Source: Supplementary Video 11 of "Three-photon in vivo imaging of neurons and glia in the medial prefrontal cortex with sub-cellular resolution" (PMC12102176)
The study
The authors built a three-photon microscope and use it through a cranial window, without implanting lenses or prisms in the brain, to image neurons, dendritic spines, microglia and astrocytes in the medial prefrontal cortex of living mice.

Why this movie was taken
It belongs to the part on astrocyte calcium activity in deep cortical layers. It was recorded in vivo 1000 µm below the brain surface in a GLAST-CreERT2::GCaMP5g::tdTomato mouse, in which tamoxifen induces both proteins in astrocytes. For these recordings, about 4-month-old mice were head-fixed and anaesthetised; no stimulus is described. Excitation was at 1300 nm. Left panel: GCaMP5g (green), a calcium indicator, brighter when calcium rises. Middle: tdTomato (magenta), a reporter that marks the astrocytes and does not report calcium. Right: merge, where overlap looks white. The printed clock runs from 0 to 330 s over 331 frames, about 1 s per frame (acquired at 3 Hz; the analysis used 3-frame averages). Scale bar 100 µm.

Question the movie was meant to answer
Does the calcium signal in deep-layer astrocytes change over time, and if so, in which parts of the cells, when and for how long?

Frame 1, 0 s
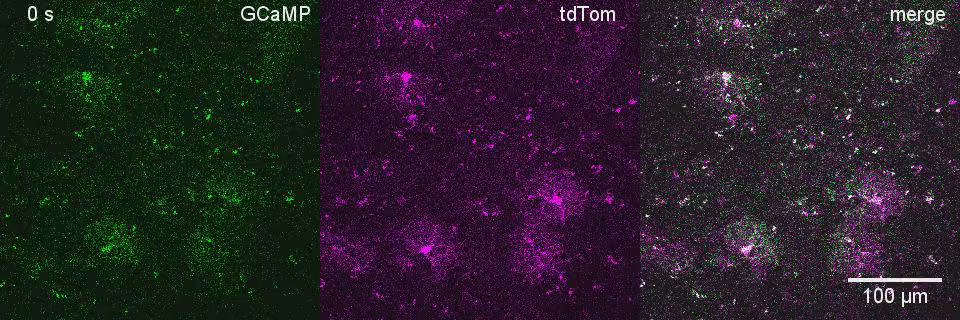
These are protoplasmic astrocytes in the deep layers of the medial prefrontal cortex, and each fills its own territory with fine branchlets that, as known from other work, contact synapses and blood vessels. tdTomato shows several of them as a compact soma inside a hazy sphere about 60 µm across; the haze is the spongiform arbor, too fine to resolve here. One cell on the right also extends a thicker process from its soma, while its neighbour below shows mostly arbor, its soma probably lying outside the focal plane.

Astrocytes signal largely through calcium. Transmitters such as noradrenaline, glutamate and ATP can trigger IP3-dependent release from the endoplasmic reticulum, and entry across the membrane adds local events in processes. General anaesthesia usually dampens this activity, so the recording tests what spontaneous signalling remains, and whether it arises in somata or arbors.

At the start, GCaMP5g is weak overall: strongest in the soma of the upper-left cell, diffuse across the arbor of the lower-left cell, and faint in the two right-hand cells despite their strong tdTomato. That mismatch could reflect resting calcium or unequal indicator expression; one frame cannot separate them. Small specks scattered between cells, many bright in both channels, are probably autofluorescent deposits such as lipofuscin rather than calcium events.

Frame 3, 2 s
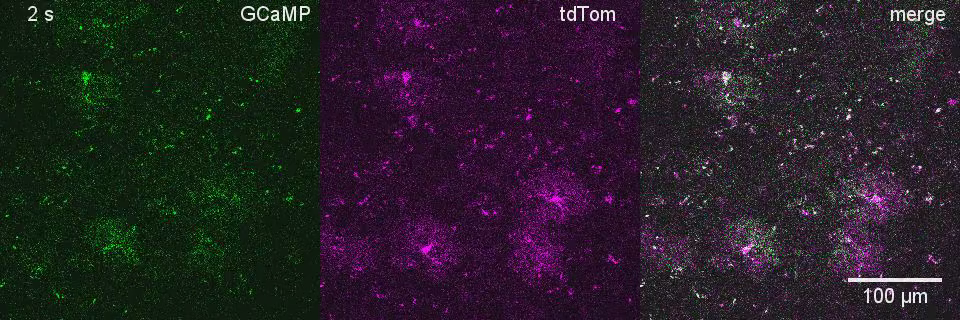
The astrocytes stay at rest over these two seconds. GCaMP5g keeps the same pattern, strongest in the soma of the upper-left cell, spread through the arbor of the lower-left cell and weak in the right-hand pair, and no soma or arbor brightens and holds it. The grainy flicker inside the arbors is similar in tdTomato, which does not report calcium, so it probably reflects few photons at this depth.

In the lower-left cell, GCaMP5g stays weighted toward the arbor on one side of the soma, while tdTomato peaks in the soma itself. This may mean higher resting calcium in those branchlets, or simply an uneven distribution of indicator.

The specks between cells keep their places with no clear transient, which fits autofluorescent deposits. Astrocyte calcium events typically last seconds to tens of seconds in other work, so this interval gives a baseline and does not show that the cells are silent.

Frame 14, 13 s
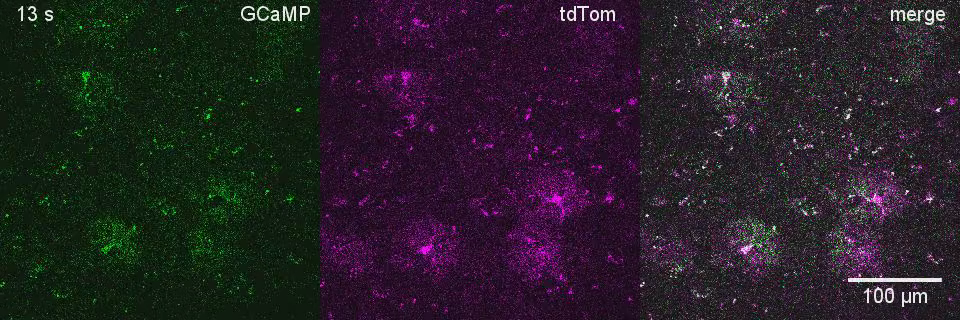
The astrocytes remain near their resting calcium level for another eleven seconds. GCaMP5g in the arbors of the lower-left cell and the right-hand pair looks slightly stronger in some frames, including the last, but it rises and falls between neighbouring frames without building up or spreading, so I would not call it a calcium event. The soma of the upper-left cell also keeps a steady signal.

The uneven GCaMP5g within cells persists. It favours the arbor over the soma in the lower-left cell, and in the right-hand pair it leans toward the side facing that cell. Because these biases point in opposite directions, a simple offset between channels is unlikely. Their persistence fits uneven indicator or a stable difference in resting calcium better than a brief local transient.

Anaesthesia is probably keeping noradrenergic drive low, a major trigger of widespread astrocyte calcium rises in other work. Small events in fine branchlets could still be hidden by the noise.

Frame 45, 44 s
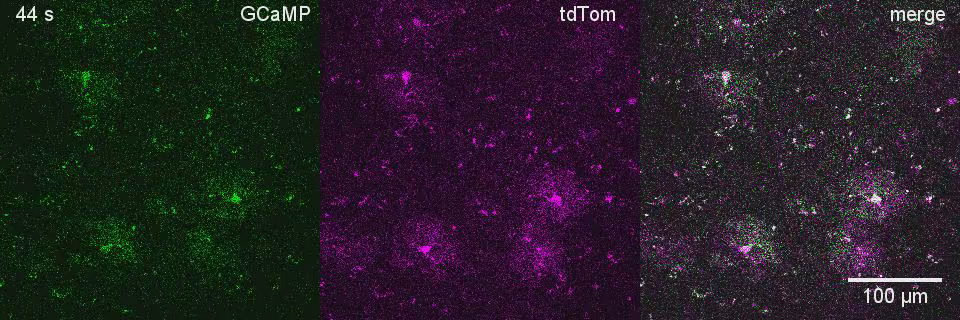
The upper cell of the right-hand pair now raises calcium in its soma, the first clear event of the recording. Its GCaMP5g soma signal was still weak at 39 s and stands out sharply at 44 s, with a milder increase in the arbor close around it. tdTomato in the same soma does not brighten to match, so a focus shift is an unlikely cause. The onset therefore took five seconds or less, but its duration is still unknown.

The rise is confined to this cell: its neighbour below, the lower-left cell and the upper-left soma stay near baseline. That argues against a network-wide noradrenergic surge and fits a cell-autonomous or local trigger, probably IP3-dependent release from the endoplasmic reticulum. Branchlets on the side facing the lower-left cell carried faint, fluctuating GCaMP5g beforehand, but no wave can be followed from them into the soma.

This soma evidently contains working indicator, so its earlier dimness at least partly reflected low resting calcium.

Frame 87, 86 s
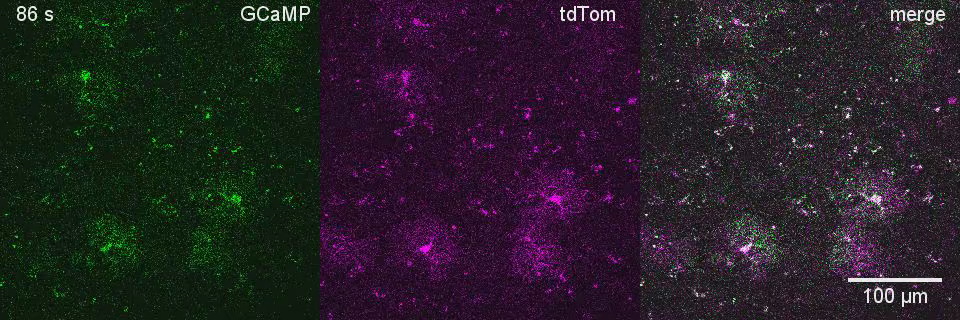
The upper cell of the right-hand pair ends its first somatic calcium event and then starts a second. Its GCaMP5g soma signal is back at its resting level by 48 s, so the event lasted only about 5 s. The soma stays dim to about 70 s, steps up at 73 to 78 s, keeps part of that rise through 82 s and is clearly bright again by 86 s. tdTomato marks this soma throughout, which argues against drift in focus. The cell probably cleared calcium through SERCA pumps and membrane extrusion, then released it again from refilled stores; the stepped second onset suggests two releases in quick succession.

The lower-left cell also becomes more active in its soma, which stands out at 57 to 62 s, fades by 65 s, and is strongest at 79 to 81 s along with a short adjoining process. The second of these rises approaches those of the other cell in size, so its earlier arbor-weighted pattern partly reflected low somatic calcium. The two somata reach their maxima at different times, so shared neuromodulatory drive is unlikely. The upper-left soma shows no comparable event.

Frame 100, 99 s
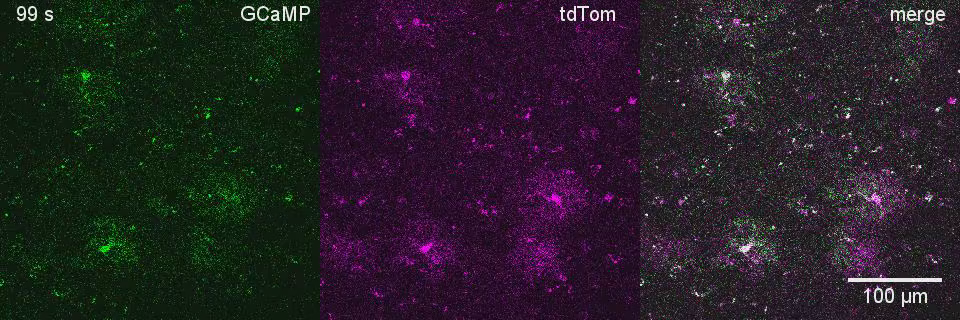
The two active astrocytes swap states. The upper cell of the right-hand pair ends its second somatic calcium event: GCaMP5g stays high in the soma to about 90 s, weakens by 92 s and by 99 s has lost most of its rise. That decline over several seconds fits gradual calcium clearance. Counted from its first step near 73 s, the event lasted about 25 s, much longer than the first, although its main peak took only about 9 s.

The lower-left cell then raises calcium in its soma, from a dim level at 88 to 92 s to clearly bright at 95 s and through 99 s. Its arbor changes little, so the rise is mainly somatic, probably IP3-driven store release. tdTomato remains steady in both somata, which argues against focus drift.

The sequence might suggest a wave through gap junctions or ATP, but no front crosses the roughly 150 µm between these somata and the lower right-hand cell stays quiet. Independent local triggers seem likelier. The upper-left cell remains steady.

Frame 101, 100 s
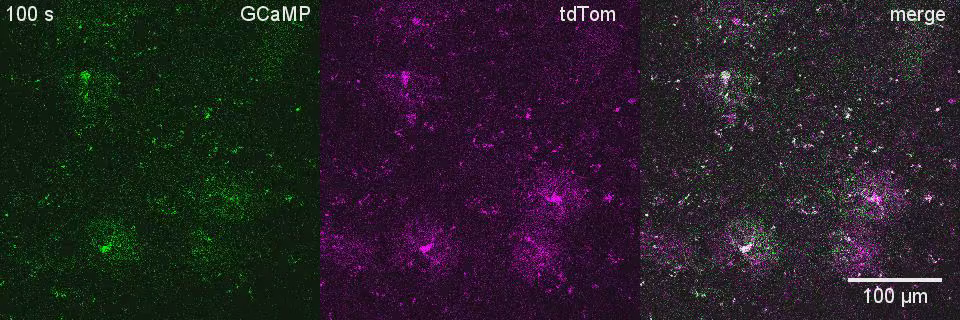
The lower-left astrocyte keeps its somatic calcium raised for one more second, so this event has now lasted at least about five seconds. GCaMP5g remains bright in the soma and weaker in the arbor, with no sign of spread into the branchlets. Store release is probably still balancing or outpacing clearance by SERCA and membrane pumps. The upper cell of the right-hand pair stays near arbor level in its soma after its second event, and its lower neighbour remains quiet.

The upper-left astrocyte shows more of a short process below its soma, but GCaMP5g and tdTomato reveal it together, and specks between the cells change shape at the same moment. A slight shift of the tissue through the focal plane, perhaps from breathing, explains this better than calcium entering the process. The earlier somatic events still stand, because tdTomato did not follow GCaMP5g in those.

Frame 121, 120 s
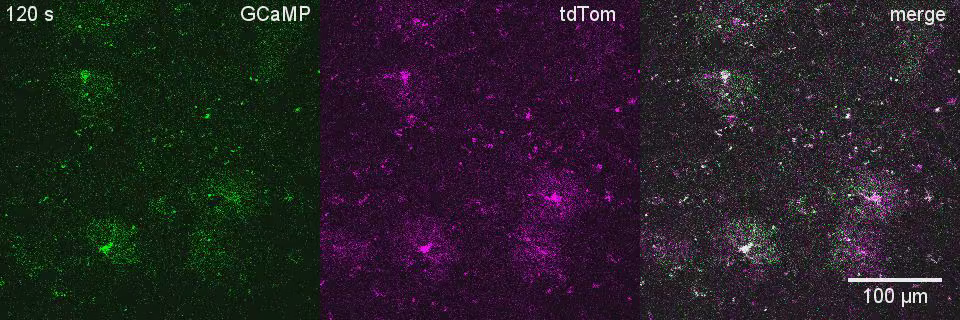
Both active astrocytes release calcium again, still out of step with each other. The lower-left cell first winds down its event: GCaMP5g in its soma weakens by 103 s and settles about halfway through 113 s, so the peak lasted roughly 5 to 11 s. It begins to recover around 116 s and is clearly bright at 120 s, while tdTomato marks the soma throughout. Its strongest rises so far fall near 60, 80, 99 and 120 s, roughly 20 s apart. That suggests repeated store release and refilling, probably IP3-driven, though four peaks are too few to establish a rhythm.

During that lull, the upper cell of the right-hand pair shows a third somatic rise that peaks at about 111 s, about as bright as the second, and is mostly gone by 117 s. Its stores can therefore refill within about 20 s.

The arbors change little beyond their usual flicker, and no front links the two cells. The lower right-hand and upper-left astrocytes show no clear event, so local control within each cell remains likelier than shared drive.

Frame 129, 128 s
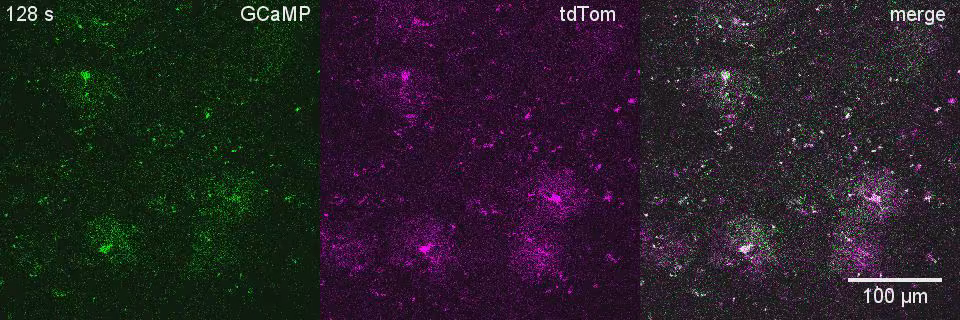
The lower-left astrocyte holds its latest somatic calcium event. GCaMP5g in its soma stays well above its early level from about 117 to 128 s, apart from a single weaker second at 127 s, while tdTomato keeps the soma bright. The rise has therefore lasted at least 11 s, and its slight easing after 124 s suggests that store release still nearly balances SERCA and membrane pumps. The arbor keeps its diffuse signal without a surge to match, so the event again stays mainly somatic.

The upper cell of the right-hand pair adds a fourth, smaller somatic rise, from about 120 s to a peak near 125 s, roughly half the height of its third; it has partly faded by 128 s. A smaller IP3 signal or partly refilled stores could explain its size. The upper-left soma looks sharper at 128 s, but it has flickered in both channels, and a thin process of the lower right-hand cell appears in both at 127 s. Slight tissue movement through the focal plane, probably from breathing, explains these better than calcium.

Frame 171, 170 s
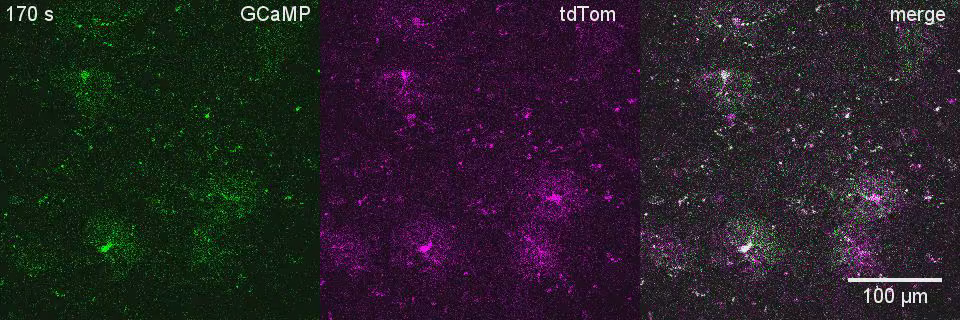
The upper cell of the right-hand pair and the lower-left astrocyte keep producing separate somatic calcium events, and a third soma joins them. The upper right-hand soma is strong in GCaMP5g from about 133 to 142 s, low by 145 s and, after a brief weaker rise at 147 to 149 s, stays low to 170 s. That main event lasted about 10 s.

The lower-left soma stays raised to 136 s, so its previous rise lasted about 20 s. It drops by 139 s, brightens again at 142 to 146 s just as the other soma fades, and drops once more by 148 s. It recovers from about 153 s and stays bright from 157 to 170 s. tdTomato holds steady in both somata, their arbors show no matching surge, and the lower right-hand cell stays quiet, again favouring local, probably IP3-driven release. The lows between events no longer reach the resting level of the first 50 s, so calcium clearance may be less complete.

The third soma, a small tdTomato-marked astrocyte about 55 µm beyond the upper-left cell at the edge of the field, more than doubles its GCaMP5g above background at 133 to 141 s. In the upper-left cell, a short process comes and goes in both channels, which fits tissue movement.

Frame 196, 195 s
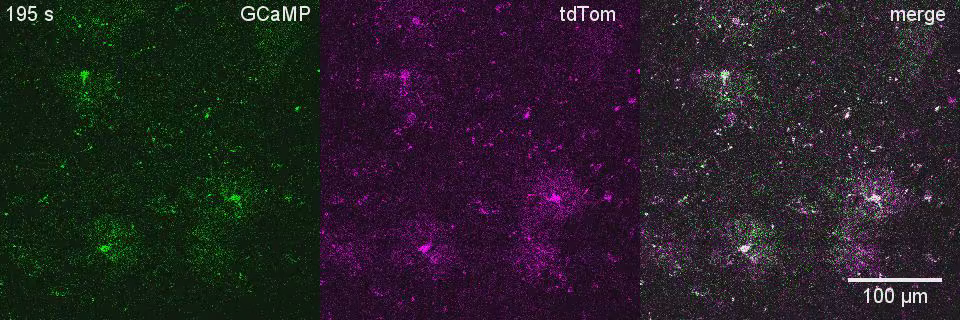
The upper cell of the right-hand pair and the lower-left astrocyte now hold raised somatic calcium together, after mostly alternating. In the right-hand soma, GCaMP5g climbs from a low level at 170 s to a clear signal at 174 to 178 s, weakens around 182 s, then is bright again from 186 to 195 s. The incomplete gap could mean two closely spaced releases or one fluctuating event.

The lower-left soma does not return to its earlier low. It dips around 174 s, peaks at 183 to 187 s and is still high at 195 s, so this rise has lasted nearly 40 s since about 157 s, longer than its previous ones. Repeated IP3-driven release before clearance finishes is a likely reason.

Their overlap could be chance, since the onsets differ and no front links the cells. The arbors show no sudden surge, but those of the upper right-hand, lower-left and upper-left cells have crept upward in GCaMP5g, by roughly 10 to 30% above background since the first minute, while tdTomato did not follow. The lower right-hand arbor has barely changed. The upper-left soma has slightly stronger GCaMP5g relative to tdTomato at 195 s, too little to call an event.

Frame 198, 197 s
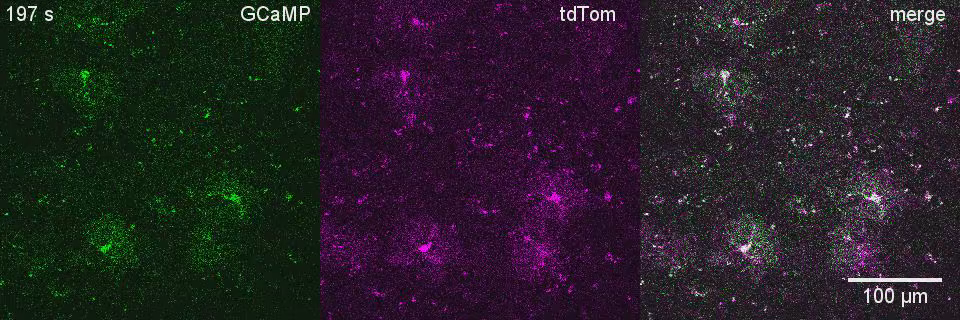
The upper cell of the right-hand pair and the lower-left astrocyte keep their somatic calcium raised together for two more seconds, so store release in both is probably still roughly matching clearance. GCaMP5g in the right-hand soma is strong at 195 and 196 s and perhaps a little weaker at 197 s. This phase, which began around 187 s, has therefore lasted about 10 s, and the last dip is too small to call its end.

In the lower-left cell, GCaMP5g looks stronger in the soma and a short adjoining process at 196 s, but tdTomato also shows that process more clearly, so slight tissue movement explains it better than calcium spreading outward. Both arbors only flicker. The lower right-hand cell shows a small spot in both channels and no calcium event of its own. The slight relative increase in the upper-left soma at 195 s does not build, which supports treating it as noise.

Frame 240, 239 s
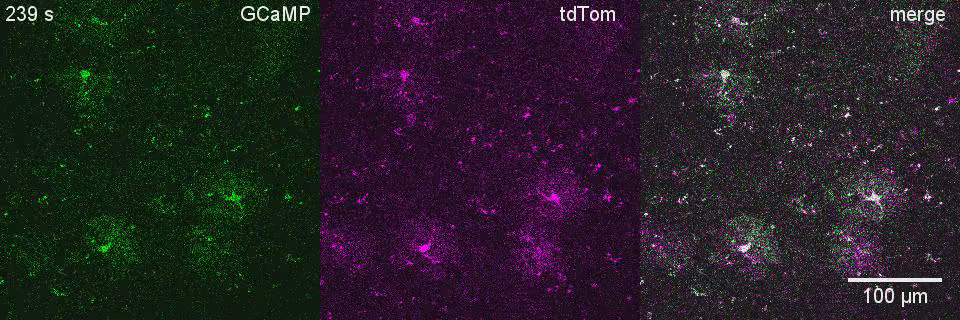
The upper cell of the right-hand pair lets its long somatic calcium elevation sag and then restores it. Its GCaMP5g soma signal eases after about 200 s and reaches a low at 216 to 217 s, roughly half of the rise being lost, while tdTomato still marks the soma. It is bright again by 221 s and remains so through 239 s. Since the dip stays above the resting level of the first 70 s, this is one elevation with a trough and not two separate events. The fall takes longer than the return, as expected if SERCA and membrane pumps clear calcium gradually and IP3-driven release then restarts quickly.

The lower-left astrocyte keeps a raised somatic signal, clearest near 218 s, just when the other soma is low. That supports treating their earlier overlap as chance. Its soma has not returned to its early dim level, perhaps because release repeats before clearance finishes.

No arbor surges with either soma, but the slow rise in arbor GCaMP5g continues and now includes the lower right-hand cell. The small soma at the edge of the field, beyond the upper-left cell, also climbs without stronger tdTomato. The upper-left soma looks slightly stronger in GCaMP5g than in tdTomato at 232 to 239 s, still too little to call an event.

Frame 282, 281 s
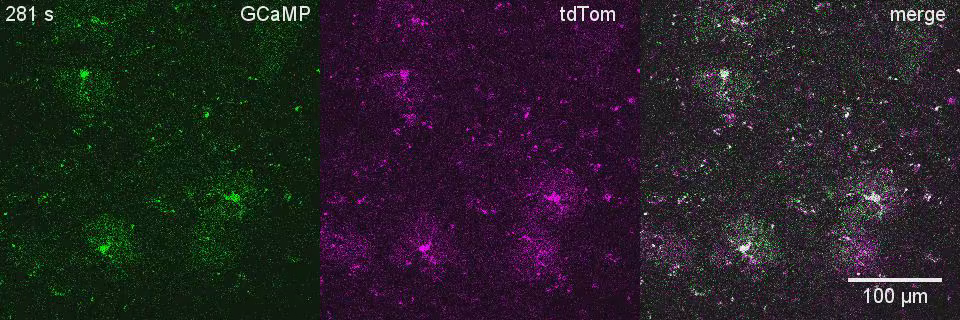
The upper cell of the right-hand pair and the lower-left astrocyte now hold somatic calcium raised rather than firing separate events. Both somata dip in GCaMP5g around 244 to 246 s, are strong again by 253 s and stay high to 281 s. In the right-hand soma this phase has lasted about 60 s since 221 s, against about 5 to 25 s for its early events, and neither soma returns to its early dim level.

Repeated IP3-driven release, perhaps sustained by store-operated calcium entry, could hold such a plateau. Astrocytes in superficial cortex of anaesthetised young rats also show spontaneous plateaus longer than 50 s (PMC387267), so the plateau itself need not be abnormal.

Chance overlap is less secure than I suggested, because the elevation is wider than these two somata. Arbor GCaMP5g in all four main cells is now roughly 20 to 40% above its first-minute level, and the small soma at the edge of the field keeps climbing, while tdTomato does not follow and the autofluorescent specks stay level. Lightening anaesthesia or laser warming could be a slow shared influence. The upper-left soma weakens and recovers partly in step with tdTomato, so tissue movement remains likelier for its brief changes. No wave enters the arbors.

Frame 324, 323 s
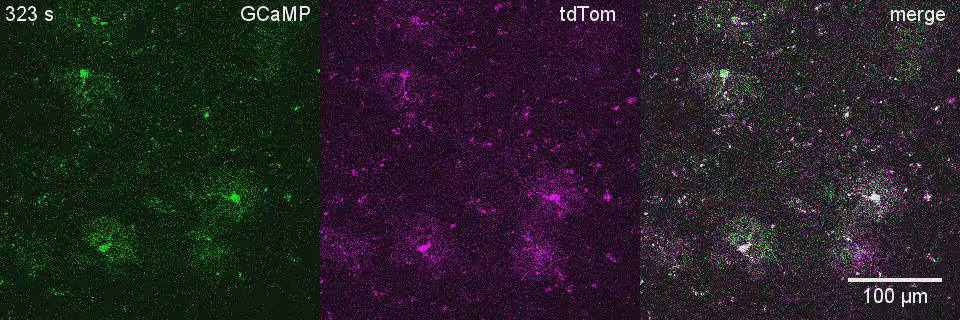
The upper cell of the right-hand pair and the lower-left astrocyte stay in their raised somatic calcium state for another 42 s. In the right-hand soma, GCaMP5g dips only slightly near 298 s and is strong at 323 s, so this phase has lasted about 102 s since 221 s. The lower-left soma also stays high and is a little weaker at 323 s, but that is within its usual variation. Longer elevation probably means that repeated store release, perhaps with calcium entry, now keeps pace with SERCA and membrane pumps; a slow drift in anaesthetic depth or laser warming remains possible.

The lower right-hand astrocyte, quiet until now, gains GCaMP5g from about 290 s in the centre of its territory, where tdTomato shows its process and perhaps the edge of its soma. The signal there ends roughly 40% higher above background while tdTomato does not rise, so calcium is probably increasing rather than the cell moving into focus.

The upper-left astrocyte has strong GCaMP5g in its soma at 323 s while tdTomato there is weaker, but a single time point cannot establish an event. Its arbor and the others stay slightly above their early level without surging, so a slow, weak elevation now reaches every main astrocyte in view.

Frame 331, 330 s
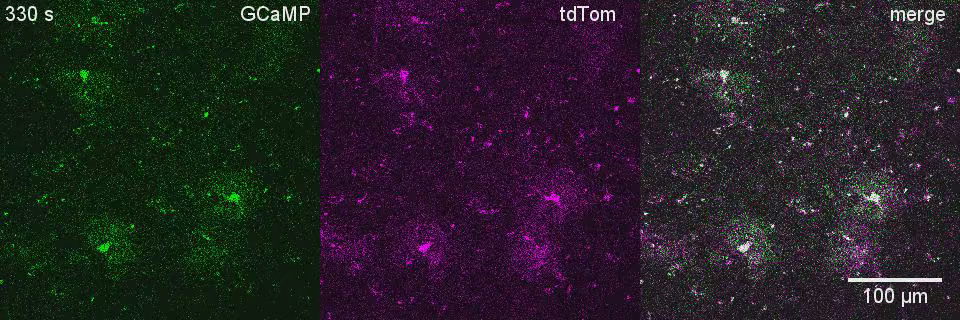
The upper cell of the right-hand pair and the lower-left astrocyte still hold raised somatic calcium when the recording ends. GCaMP5g stays high in both somata through these seven seconds, with only brief flicker. The right-hand phase has now lasted about 109 s since 221 s, and its end is not seen. Store release, perhaps with calcium entry, is probably still matching clearance.

The upper-left soma does not confirm the possible rise at 323 s: GCaMP5g is weaker by 324 s and then only fluctuates, while tdTomato is strong at 330 s, so noise and tissue movement explain it better. In the lower right-hand cell, a thin process comes and goes in both channels, while the late GCaMP5g gain at the centre of its territory persists.

Across the movie, then, calcium changes most in the somata of two cells, first as events of roughly 5 to 25 s, later as elevations of minutes. A third, smaller soma at the edge of the field fires once and then climbs, and arbor GCaMP5g drifts upward in all four main cells. No wave was resolved, though small branchlet events could be hidden by noise.

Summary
Protoplasmic astrocytes sense transmitters across their fine arbors and, as known from other work, signal largely through calcium released from the endoplasmic reticulum via IP3 or entering across the membrane. Here GCaMP5g follows calcium, while tdTomato marks the cells and exposes tissue movement.

No clear event appears before 43 s. The upper cell of the right-hand pair then raises somatic calcium at 43 to 47 s, at 73 to 98 s, near 111 s, more weakly near 125 s, and at 133 to 142 s. The lower-left soma rises near 60, 80, 99, 117 to 136 and 142 to 146 s, mostly out of step with it. A small soma at the edge of the field, beyond the upper-left cell, rises at 133 to 141 s. The lower-left soma stays raised from about 157 s and the upper right-hand soma from about 172 s, with a trough near 216 s, both to the end at 330 s. The upper-left soma gains only slowly; the lower right-hand cell stays quiet until about 290 s, then brightens at its centre.

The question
The calcium signal does change over time, mainly in somata. Early events last roughly 5 to 25 s; later elevations last more than 150 s and do not end in the recording. By the end, GCaMP5g above background is about three times its early level in the upper right-hand soma and nearly two and a half times in the lower-left soma, while tdTomato stays level or falls slightly.

Early events stay within about 12 µm of the soma centre; the outer arbor does not rise with them. Arbors instead gain GCaMP5g slowly, by roughly 20 to 50% above background over the movie, in all four main cells. tdTomato does not rise with it and the autofluorescent specks stay level, so changes in laser power or focus are unlikely causes. No spreading wave was resolved, but noise could hide small branchlet events.

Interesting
Astrocytes shift from brief events to sustained elevation. Spontaneous plateaus longer than 50 s occur in superficial cortical astrocytes of anaesthetised young rats (PMC387267), so this may be a normal mode, held by repeated release or store-operated calcium entry. Because the slow rise reaches every main cell, lightening anaesthesia or laser warming is also possible. I am fairly sure of the shift, but not of its cause. Longer recordings at varied laser power and anaesthetic depth, with store-operated entry blocked, would test it.

Somata fire without a matching rise in their outer arbors. In awake mouse hippocampus, calcium tends to travel from distal processes to the soma, helped by noradrenaline (PMC11089000). These events may instead start at the soma, or follow branchlet activity too small to detect here. Before 200 s the lower-left soma tends to rise about 14 s before the upper right-hand one, but there are few events, so this is only a weak hint of coupling. Faster volumetric imaging and noradrenaline would test both ideas.

GCaMP5g favours the arbor over the soma in the lower-left cell early on, unlike tdTomato. Low somatic calcium probably contributes, since the soma later brightens, but uneven indicator may too. I am moderately sure. Saturating the indicator with an ionophore in slices, or lifetime-based calcium imaging, would separate them.

